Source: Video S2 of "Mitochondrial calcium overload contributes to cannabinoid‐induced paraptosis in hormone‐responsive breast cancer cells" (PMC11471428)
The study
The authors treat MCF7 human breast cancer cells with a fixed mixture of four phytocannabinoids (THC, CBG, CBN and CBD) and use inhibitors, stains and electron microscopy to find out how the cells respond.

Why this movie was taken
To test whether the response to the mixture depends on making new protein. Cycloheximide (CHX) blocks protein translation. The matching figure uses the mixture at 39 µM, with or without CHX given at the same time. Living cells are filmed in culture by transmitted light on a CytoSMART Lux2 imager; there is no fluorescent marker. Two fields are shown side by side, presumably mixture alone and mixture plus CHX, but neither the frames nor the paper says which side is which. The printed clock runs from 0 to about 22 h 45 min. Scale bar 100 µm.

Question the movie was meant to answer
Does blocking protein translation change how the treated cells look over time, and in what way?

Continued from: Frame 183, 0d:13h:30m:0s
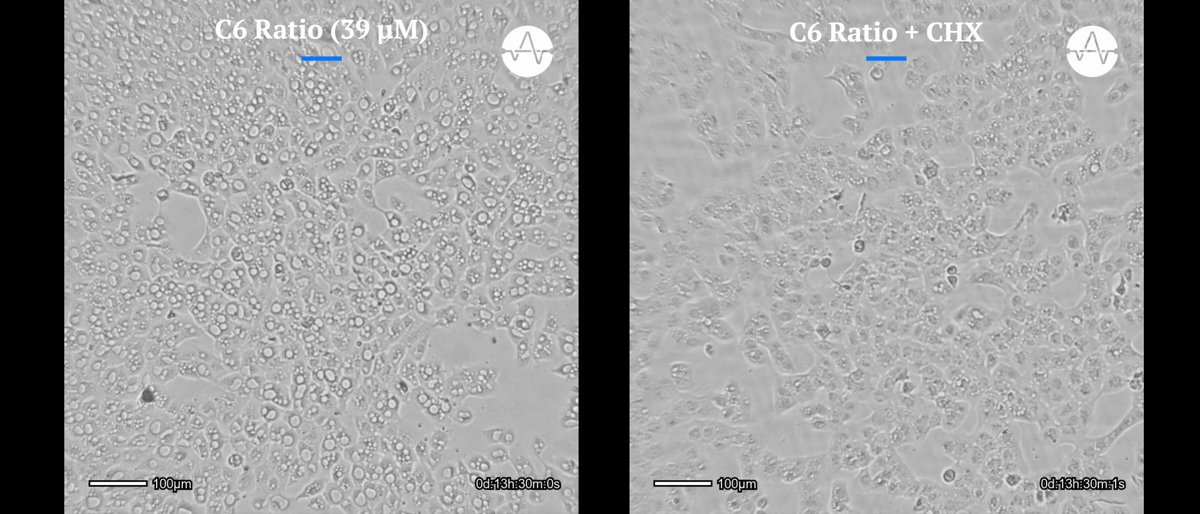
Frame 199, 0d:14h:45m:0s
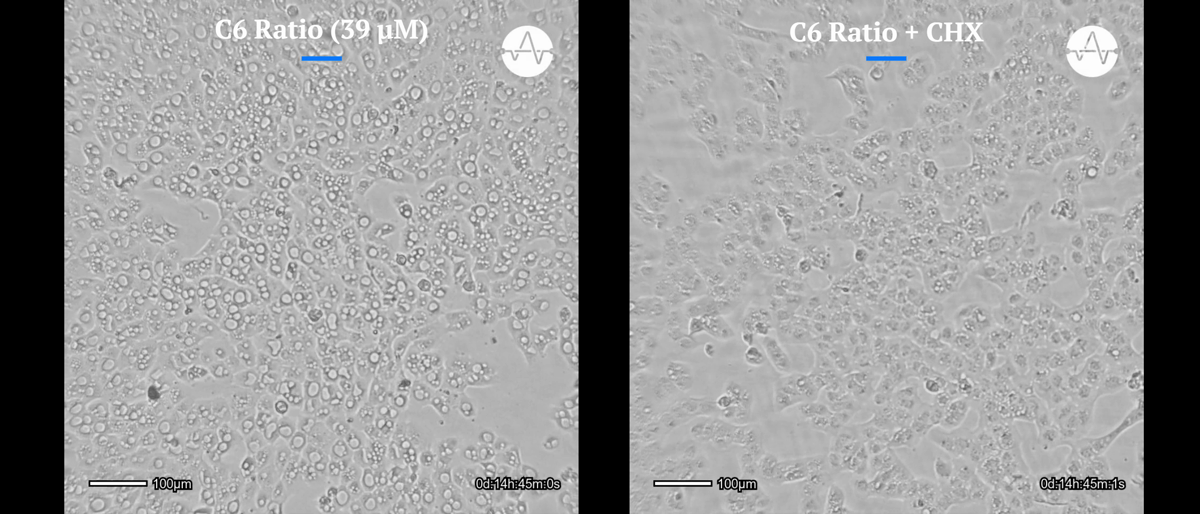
In the mixture-alone culture, heavily vacuolated MCF7 cells can still divide and respread, and retraction is not one-way. The vacuolated cell stretched across the lower gap rounds into a sphere by 14 h, becomes a pair by 14 h 15 and is flattening by 14 h 45, so swelling has not disabled its spindle or cytokinesis. Beside it, the smooth arc that opened by 13 h 30 is partly refilled by thin, spread cytoplasm. In the upper gap, the round cell on a tether frees itself by 13 h 45, rejoins the edge and spreads again by 14 h to 14 h 15 with its vacuoles intact. Rounding up at a gap edge is therefore reversible, which weakens my picture of adhesion steadily yielding. Vacuoles are merging: two stacked in one cell at 14 h 30 become a single hourglass by 14 h 45.

In the cycloheximide culture, one sphere becomes a pair by 14 h. A group of cells then rounds and turns granular, and one of these is a pair by 14 h 30, so at least part of the group is in mitosis. The cell that rounded at 12 h 45 is still an undivided sphere, so arrest or early death is possible. Packed large vacuoles remain absent, so the translation-dependent difference holds.

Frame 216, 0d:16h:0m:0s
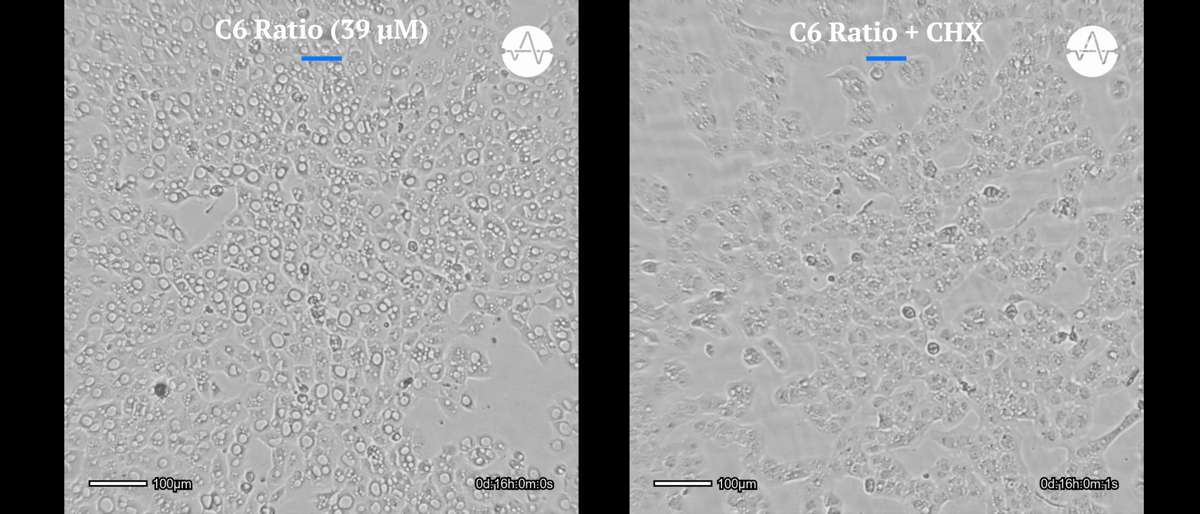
In the mixture-alone culture, MCF7 cells are now spreading back into some gaps while still vacuolated, so retraction no longer dominates. The gap around the upper dark cell largely fills by 16 h, and the one to its left narrows as vacuolated cells and thin cytoplasm advance. The sheet as a whole is on the move, flowing at roughly 14 µm per hour, whereas the cycloheximide sheet barely shifts. Adhesion and motility must therefore remain working in these cells; division may add cells too. One sphere splits by 15 h 15 and another by 15 h 30, the second soon losing its rounded outline. A refractile chain that forms by 15 h 30 includes the inert angular cell present from the start, flanked by newly rounded neighbours, so it need not be a fragmenting cell. Vacuoles go on merging: the hourglass of 14 h 45 is one large vacuole by 15 h, and the largest tenth now exceed about 16 µm.

In the cycloheximide culture, several of the granular group become pairs by 15 h 15 and most flatten, favouring mitosis over death. Other cells round up, and the sphere from 12 h 45 stays undivided. Modest vesicle clusters are common, so protection looks partial, but packed large vacuoles remain absent.

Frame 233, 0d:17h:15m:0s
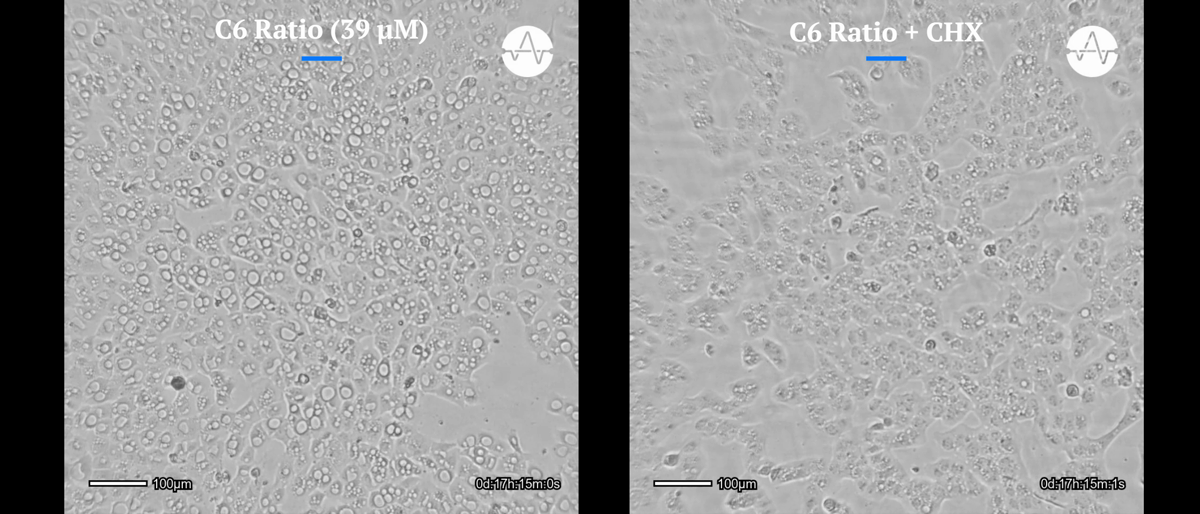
The mixture-alone MCF7 cells are rearranging as a moving sheet rather than swelling much further. Most vacuoles keep their size, but merging continues: in one cell a stack of vacuoles becomes a single large, angular one by 17 h 15. Vacuolated cells advance into the upper gap, while the large gap extends as cells along its edge pull back, so spreading and retraction coexist. My 16 h view that retraction no longer dominates holds only locally. The dark body travels without spreading, at about the speed of the sheet around it, some 15 µm per hour, as a dead cell carried by moving neighbours would. In the refractile chain, the inert angular cell persists while the small round neighbour beside it stays round, so I cannot call the chain either a division or a fragmenting cell.

In the cycloheximide culture, a sphere at 16 h 15 to 16 h 30 gives way to a pair by 16 h 45, probably dividing. Another stays undivided all interval and becomes smaller, suggesting arrest or death. The sheet itself hardly moves. Vesicle clusters remain modest, so suppression of massive vacuolation still holds, even as smooth clear areas between the cells persist and one widens.

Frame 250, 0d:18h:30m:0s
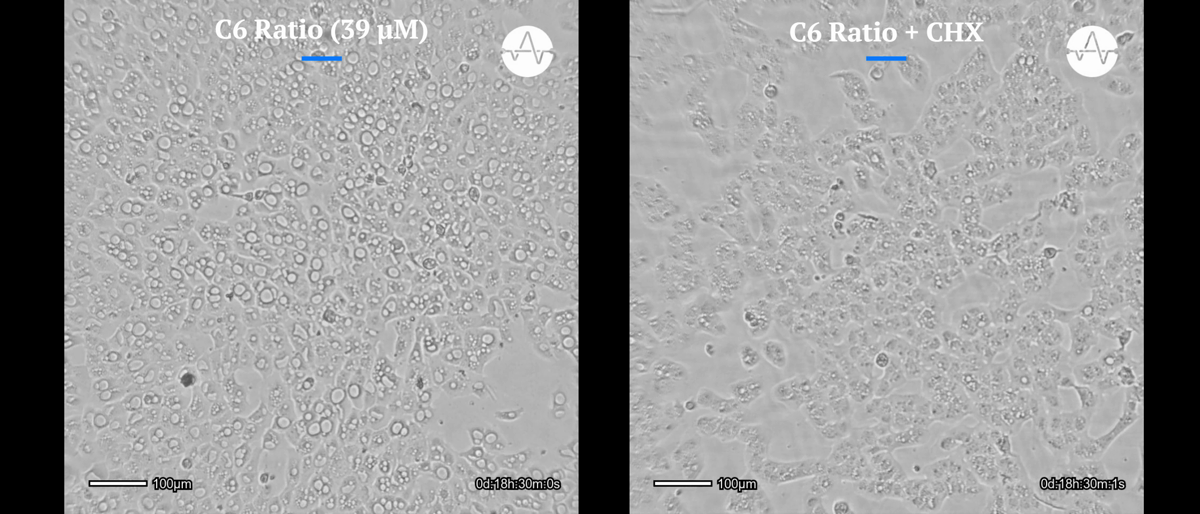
The mixture-alone MCF7 cells are still dividing and moving with little further swelling. Beside the upper gap, one cell rounds by 18 h and by 18 h 30 becomes narrow, joined bodies with a long process into the gap. This is probably late division, though failed division or retraction could look similar. Nearby rounded cells also give way to narrow shapes. Vacuolated cells and thin cytoplasm advance into the upper part of the large gap, so the extension I noted at 17 h 15 has partly reversed. One large angular vacuole becomes rounder by 18 h, consistent with fusion and relaxation of its membrane. That argues against permanent loss of tension, at least there. The dark body still does not respread.

In the cycloheximide culture, a sphere becomes a dumbbell-like pair by 18 h and then narrows, probably dividing, while another that appears by 17 h 45 stays undivided. Gaps widen locally, but vesicles remain modest: translation block limits vacuolation without preserving the sheet.

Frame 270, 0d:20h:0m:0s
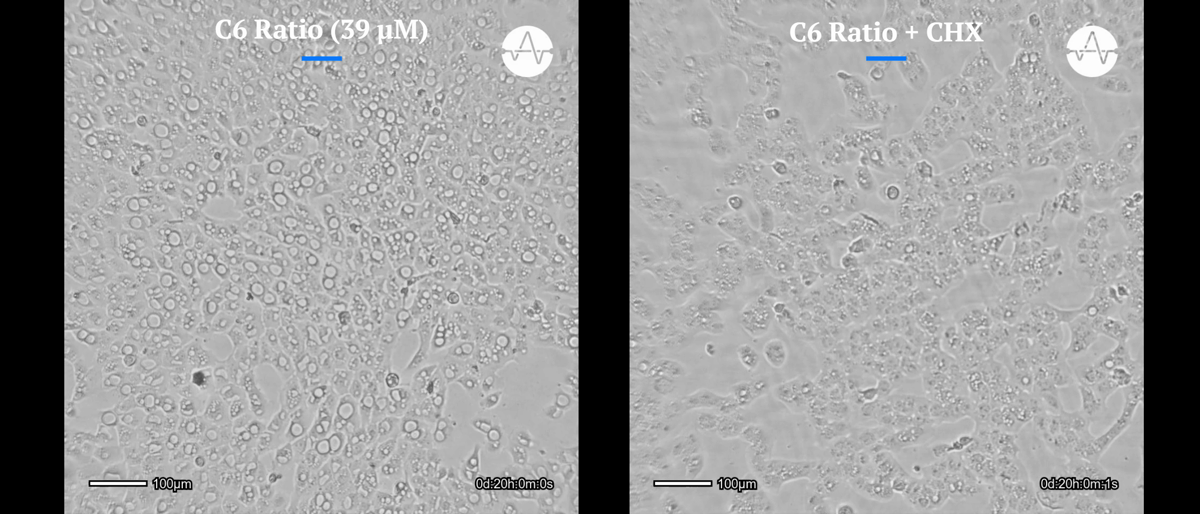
In the mixture-alone culture, vacuolated MCF7 cells still divide and rearrange, but local retraction gains again while vacuole size barely changes. The joined bodies beside the upper gap spread out and lose their refractile outlines by 19 h, supporting the division I inferred at 18 h 30. Another sphere, present at 19 h, narrows by 19 h 15 and then flattens, probably also dividing. Near the large gap, a heavily vacuolated cell compacts by 19 h 45 and becomes a sphere by 20 h as the adjoining clear area widens. It could be entering mitosis or losing adhesion. A rounded gap also opens near the dark body, which still does not respread. Local contraction probably outpaces attachment here, without a sheet-wide collapse.

In the cycloheximide culture, one sphere becomes a pair by 18 h 45 and then flattens, consistent with division. Several others round up, and one remains undivided from 19 h 30 to 20 h, leaving mitosis, arrest or toxicity possible. Vesicles remain modest, so suppression of massive vacuolation persists.

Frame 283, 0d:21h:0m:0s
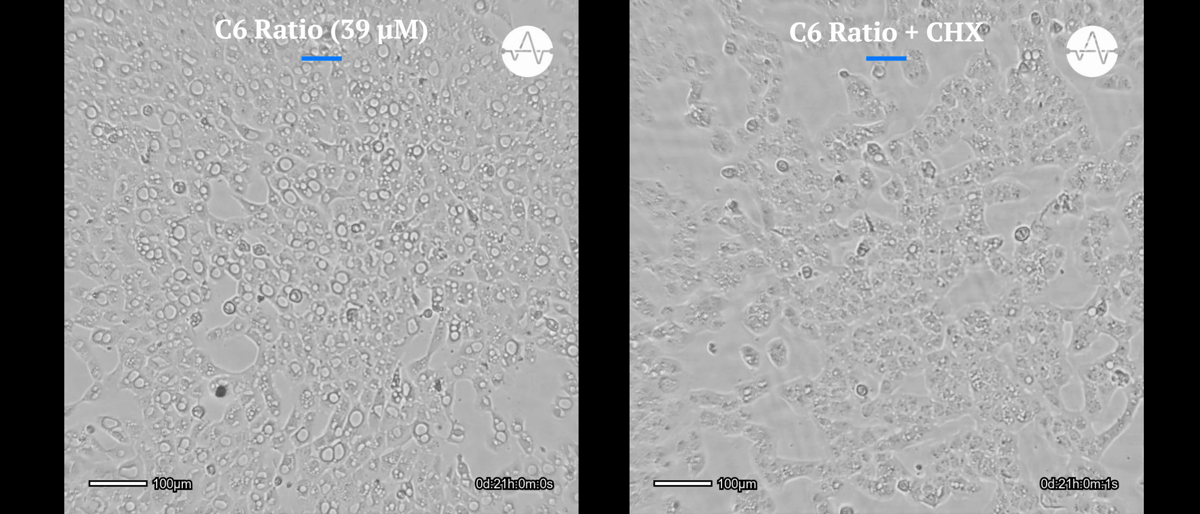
In the mixture-alone culture, rounding beside gaps again ends in division for at least one heavily vacuolated MCF7 cell. The sphere near the large gap, which I left as mitosis or adhesion loss, becomes a pair by 20 h 45 and elongates by 21 h, favouring mitosis. Another rounds by 20 h 15 and looks like a small pair by 21 h. Several more round between 20 h 30 and 21 h, including one that contracts at a gap edge. Those remain undivided, so their fate is open.

The rounded gap beside the dark body widens steadily with a smooth rim, as expected if its border cells pull back under tension, while the neighbouring narrow gap largely fills. The dark body shifts and becomes more compact, fitting a dead cell moved by its neighbours. Vacuole size stays near its plateau.

In the cycloheximide culture, a sphere becomes a pair by 20 h 15, while two others stay round from 20 h 30 to 21 h, one on a long thread, perhaps a retraction fibre. More cells round, but vesicles remain modest, so suppression of massive vacuolation holds despite this stress or mitosis.

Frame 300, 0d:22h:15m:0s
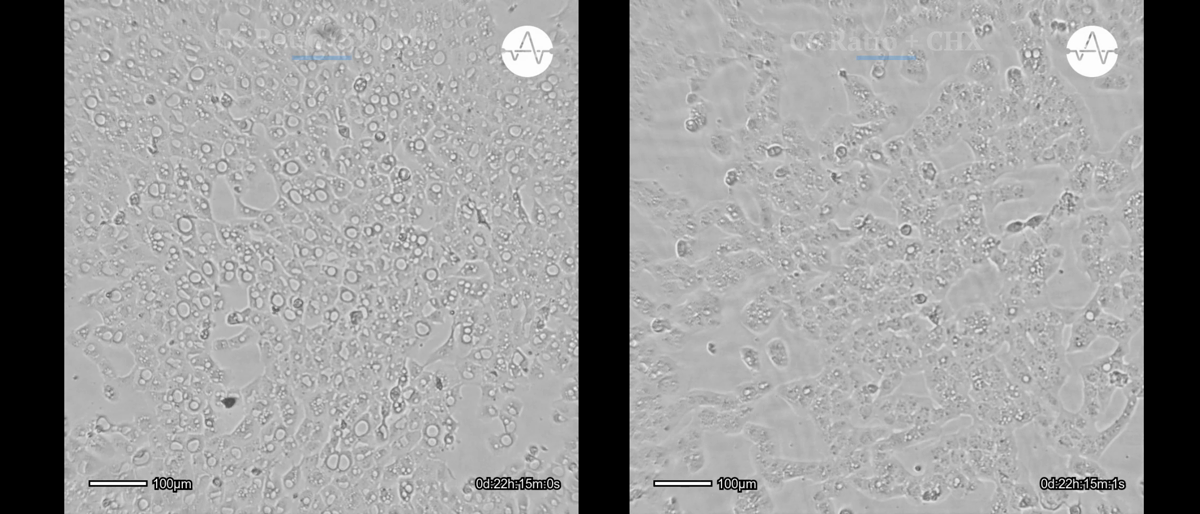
Dividing and retracting continue in both MCF7 cultures, and the mixture-alone cells, though full of vacuoles, still complete mitosis. In that culture, one sphere left of the upper gap becomes a small pair by about 21 h 30 and flattens by 22 h. The granular sphere at the edge of the widening gap becomes two narrow bodies by 22 h, probably dividing. The gap-edge cell above it, whose fate I left open, elongates with clear vacuoles inside but without a visible split, so it may be spreading again after a reversible rounding rather than dividing. Another vacuole-packed cell rounds by 21 h 45 and is still undivided. Vacuole size hardly changes, so net influx is probably near balance, although fewer vacuoles now stand out, through merging, flattening or slightly softer focus. The rounded gap widens until the dark body lies at its edge, angular and unspread, consistent with a dead cell carried by its neighbours.

In the cycloheximide culture, the sphere on a thread becomes a pair by 21 h 30 and then elongates along it, so cell division is likelier than arrest. Several other cells remain round, and vesicles stay modest: massive vacuolation is still suppressed after 22 h, making a brief delay unlikely.

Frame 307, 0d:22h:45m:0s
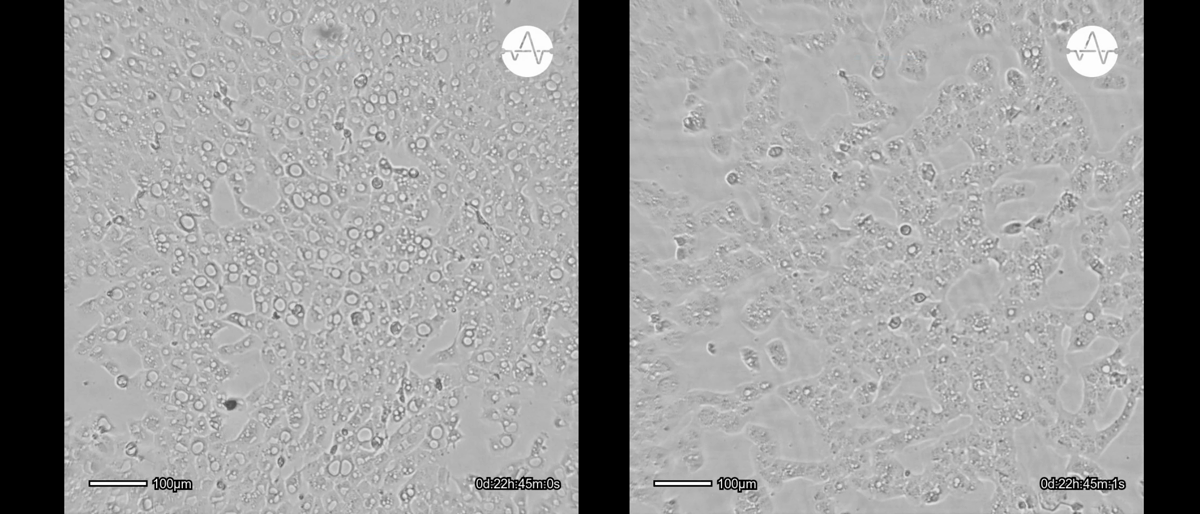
MCF7 cells given the mixture alone end the recording swollen but largely attached and still on the move. The gap-edge cell elongates by 22 h 30 and stretches across the opening by 22 h 45 as a single cell with clear vacuoles inside, so its adhesion and actin machinery still work and its earlier rounding was reversible. The paired body beside it loses its refractile outline by 22 h 30, favouring division. Another vacuolated cell, next to the large gap, rounds up, its fate unknown. Vacuole size stays at its plateau, and the dark body remains unspread.

In the cycloheximide culture, one rounded cell becomes a pair by 22 h 30 and narrows by 22 h 45, probably dividing; other spheres persist.

Over the whole movie, cycloheximide strongly suppresses massive vacuolation, though modest vesicles and gaps still form. Its sheet also stays almost fixed, while the mixture-alone sheet flows at up to about 18 µm per hour, so blocking translation probably limits collective movement as well as swelling. This supports a need for ongoing translation, but neither identifies the swollen compartments nor proves paraptotic death, since most vacuolated cells outlast the recording.

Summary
MCF7 cells hold a spread, adherent sheet through attachments and contractile tension, while ion transport and proteostasis keep their internal compartments small. Both cultures begin largely confluent, without obvious large vacuoles. With the cannabinoid mixture alone, the first cells show small clear vesicles at about 2 h 30 to 2 h 45; vacuoles are widespread by 5 h 15 and pack many cells by 8 h 30. Enlargement slows gradually, nearing a plateau only at about 16 to 17 h: the largest tenth of clearly outlined vacuoles are over about 9 µm at 5 h 15, 15 µm at 13 h 30 and 17 µm at the end, while their number falls after 13 h 30. Neighbouring vacuoles are seen to merge, for example between 14 h 30 and 15 h. Fluid probably follows ions or retained protein into existing compartments, which transmitted light cannot identify. Gaps open from about 7 h 30 as cells retract, are widest at about 12 h 30, then partly refill. Vacuolated cells still divide and respread, and the whole sheet flows at about 14 to 18 µm per hour after 11 h. Most remain attached at 22 h 45.

With cycloheximide, the sheet stays mostly flat at 7 h. Small vesicles accumulate from about 6 h and level off by about 13 h, remaining modest, while gaps widen. Cells still divide throughout, but the sheet hardly moves, at about 1 µm per hour.

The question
Yes: adding cycloheximide changes the response, strongly suppressing massive vacuolation. The labels identify mixture alone on the left and mixture plus cycloheximide on the right. At 13 h 30, clearly outlined vacuoles number about 550 with the mixture alone and about 80 with cycloheximide, and those over 12 µm about 125 and 3. The difference persists to 22 h 45, so this is not a brief delay. Suppression is incomplete, since small vesicles accumulate, and the sheet still opens gaps.

The movie answers the visual question clearly, but the mechanism only partly. It shows one field per condition. The paper's companion movie adds an untreated culture, which stays free of vacuoles and closes its gaps over the same time, so vacuolation is not a consequence of filming; there is still no cycloheximide-only control. A second mixture-alone field, in the companion movies, vacuolates sooner, is heavily vacuolated by 5 h and loses far more of its sheet, so timing and severity vary between cultures. Translation, compartments and death are not measured here. Earlier staining of MCF7 cells given this combination suggested that the vacuole membrane comes from the ER (PMC7587381), and in gambogic acid-treated cells cycloheximide blocked ER and mitochondrial dilation, possibly by lowering the protein load (PMC6385239). Both fit, without proving, a paraptosis-like process.

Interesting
Heavily vacuolated cells complete division, for example from 14 h to 14 h 45, and cells that round up at gap edges can spread again, so neither swelling nor rounding need mean imminent death. I am fairly confident they divide, but not that the daughters survive. Longer tracking with labelled chromatin and a viability dye would test this.

Cycloheximide-treated cells still form small vesicles and still enter and complete mitosis hours into treatment. Translation may be needed mainly for enlargement or fusion rather than initiation; an incomplete block, or cycloheximide's own effect, could also explain this. Confidence is low to moderate. A dose series with puromycin labelling, cycloheximide-only controls, delayed addition and ER, mitochondrial and endosomal markers would separate these.

The cycloheximide sheet is almost motionless, while the mixture-alone sheet flows and refills gaps; the untreated sheet in the companion movie also moves, at about 3 to 7 µm per hour. Gaps cover more of the cycloheximide field at the end, although it was less tightly filled early on. Blocking translation may therefore prevent cells from migrating to close gaps, through turnover of adhesion proteins or toxicity. I am confident of the difference in movement between these fields, much less of the cause. Replicate fields with single-treatment controls, adhesion markers and myosin inhibition would test it.

